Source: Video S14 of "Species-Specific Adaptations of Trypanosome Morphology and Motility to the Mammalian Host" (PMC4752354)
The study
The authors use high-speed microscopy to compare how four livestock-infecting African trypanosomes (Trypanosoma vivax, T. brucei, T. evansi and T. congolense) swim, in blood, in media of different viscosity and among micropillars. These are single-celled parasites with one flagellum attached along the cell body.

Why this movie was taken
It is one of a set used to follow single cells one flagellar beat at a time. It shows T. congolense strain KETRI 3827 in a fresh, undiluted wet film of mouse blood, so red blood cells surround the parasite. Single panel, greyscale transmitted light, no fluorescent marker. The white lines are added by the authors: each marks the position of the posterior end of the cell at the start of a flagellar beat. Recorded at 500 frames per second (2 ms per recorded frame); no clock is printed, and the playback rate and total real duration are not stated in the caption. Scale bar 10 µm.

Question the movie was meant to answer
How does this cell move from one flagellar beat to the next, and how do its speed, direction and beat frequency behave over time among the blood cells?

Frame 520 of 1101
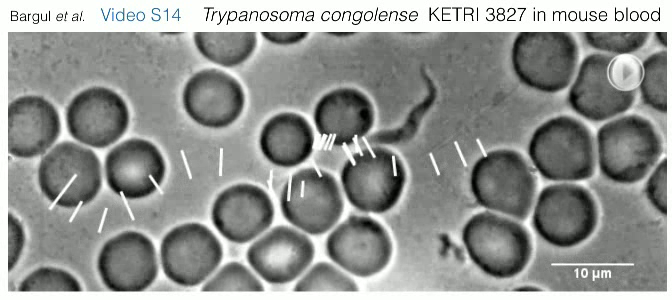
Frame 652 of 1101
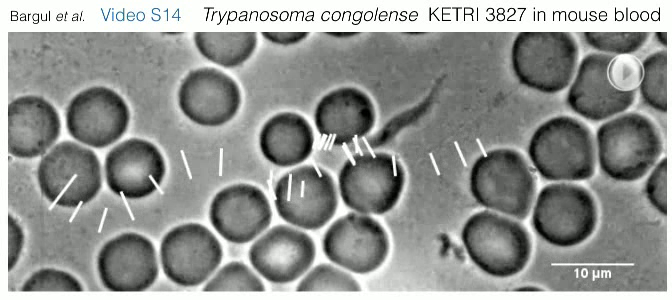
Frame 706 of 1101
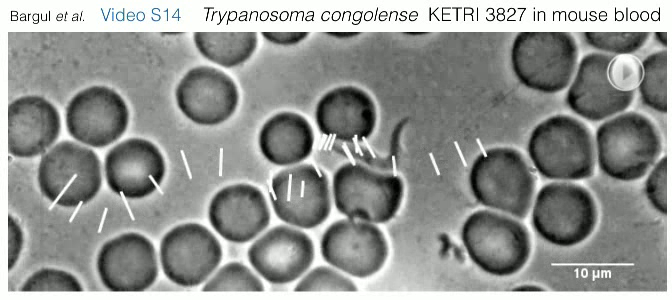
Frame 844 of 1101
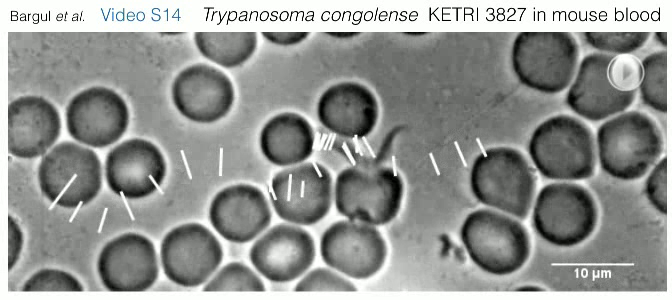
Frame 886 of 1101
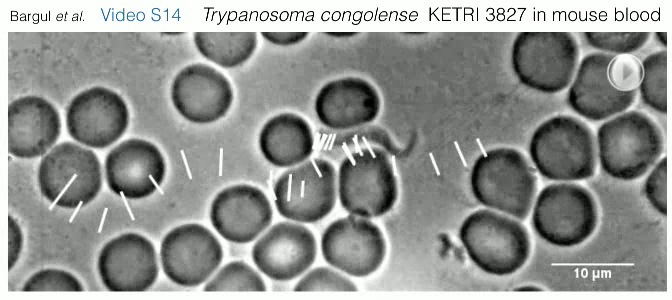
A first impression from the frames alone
The reversed beat is one-sided: deep arches repeatedly curl toward the far red cell, while opposite bends are shallower. Seen: the tip hooks or arches the same way at frames 597, 691, 785-816 and 910, ending as a hoop. Opposite phases (706-722, 753, 848, 879) look more open. Forward swimming at 1004-1036 has a more balanced wave. Known: in Leishmania and Crithidia, base-to-tip beats are asymmetric and cilium-like, while tip-to-base beats are nearly symmetric. Inference: this T. congolense cell may switch waveform as well as direction. Repeated bending to one side also suggests that the trapped body does not roll about its long axis. The far red cell blocking one side could bias the bends, so a built-in asymmetry is not established.

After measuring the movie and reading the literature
Backward-beating trypanosome bends strongly both ways
When this one parasite runs its flagellar beat in reverse, seven large bends alternate between its two sides; the bends away from the neighbouring red cell turn slightly less but are just as sharp, so the proposed one-sided beat is not seen.

The first reader saw the trapped T. congolense cell hook repeatedly toward the far red cell during reversal and proposed a one-sided, cilium-like reversed beat. The hooks are real; the one-sidedness is not.

What speaks against me comes first. The four bends toward the far cell turn 163-177 degrees, the three away turn 164, 142 and 126 (means 168 and 144). With seven bends this gives p 0.086, and the second tracing gives the same. A modest bias in total turn, confined to the last two cycles, therefore remains possible.

The bends nevertheless alternate, 7 of 7, toward and away. The away hooks at 621-645, 705-777 and 873-897 are plain by eye. They are no less sharp: mean peak curvature is 1.05 per um away and 0.88 toward (p 0.17). Away bends above 100 degrees occur in 14 of 32 traced frames and toward bends in 11; geodesic paths give 11 and 12 of 33.

The reader asked for static curvature in reverse and forward. Over three reversed cycles it is -0.127, -0.143 and +0.041 per um, so two of three lean away from the far cell. Including the final hoop, the mean is +0.034. Static over dynamic curvature is 0.16 in reverse and 0.17 in 11 forward frames. Reverse bends are larger (dynamic rms 0.467 vs 0.388), as published descriptions of reversed trypanosome beats say, but not more asymmetric. The kymograph confirms base-to-tip travel.

The one-sided look probably arose from few stills and from the hoop held at 909-957 where its end meets the far cell. That contact sustains it is inferred and untested. Roll cannot be measured in one plane.

In Video S13 a free cell of another strain also reverses. Its traced front reaches 178 degrees one way and 251 the other, with mean net turning +12 degrees. Its bends are unequal too: above 100 degrees in 11 frames one way and 6 the other, with the larger curls on the less frequent side, so it does not prove perfect symmetry. S15 was viewed only; S9 and S11 could not be traced.

The paper reports the reversal and its base-to-tip beats and plots them in Fig 6G, without bend side in what I read. Leishmania has an asymmetric reversed beat of fixed side, and T. brucei mutants are reported as asymmetric in reverse. Two T. congolense cells cannot establish a species difference.

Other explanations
1. Built-in cilium-like asymmetry of the reversed beat, as in Leishmania (about 7%). For: R bends enclose more angle. Against: static curvature changes sign between cycles (-0.127, -0.143, +0.041) and the reverse static/dynamic ratio equals the forward one.
2. Far red cell biases the last two cycles only (about 20% as a contributor). For: the lower L angles and the held hoop occur there, and L bends at 705-765 lie against that cell. Against: no case with the cell absent or on the other side in the same cell; untested.
3. No roll about the long axis: cannot be tested in one transmitted-light plane; two-sided hooks remove the evidence offered for it.
4. Tracing error hides a real bias (about 5%). For: hand control points, hidden base, forward traces not snapped. Against: geodesic paths agree, and L hooks are plain by eye at 633 and 741.

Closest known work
Nearest: PMC7595685 (opened): Leishmania, symmetric tip-to-base beat, asymmetric base-to-tip beat with static curvature of fixed side. Same question; in this cell static curvature is small and not fixed in sign.
PMC9536576 (opened): T. brucei knockdown lines; base-to-tip beating called highly asymmetric, while LC2-overexpressing cells seemed to beat base-to-tip symmetrically (not quantified).
PMC6737910 (opened): T. brucei tumbling in 3D, reversed beat in the distal part while the proximal part is curved; cites reversed beats as slower and of higher amplitude. Same large distal bends.
PMC5110981 (abstract only): Leishmania wave reversal to a ciliary waveform.
PMC4752354 (opened): the source.
Left as new: only the two-sidedness of the reversed bends in one T. congolense cell, with one other cell in partial support.

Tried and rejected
Thresholding and background subtraction failed where the body touches red cells. The first curvature measure had end artefacts and was replaced. The first forward sample (5 frames every 12, about two per beat) was too coarse and was replaced by 11 frames every 8. Cannot be run or not done: full-frame tracing of every frame, a Fourier first harmonic (dynamic rms used instead), the same cell without or with an opposite neighbour, 3D roll, and S9/S11 tracing.

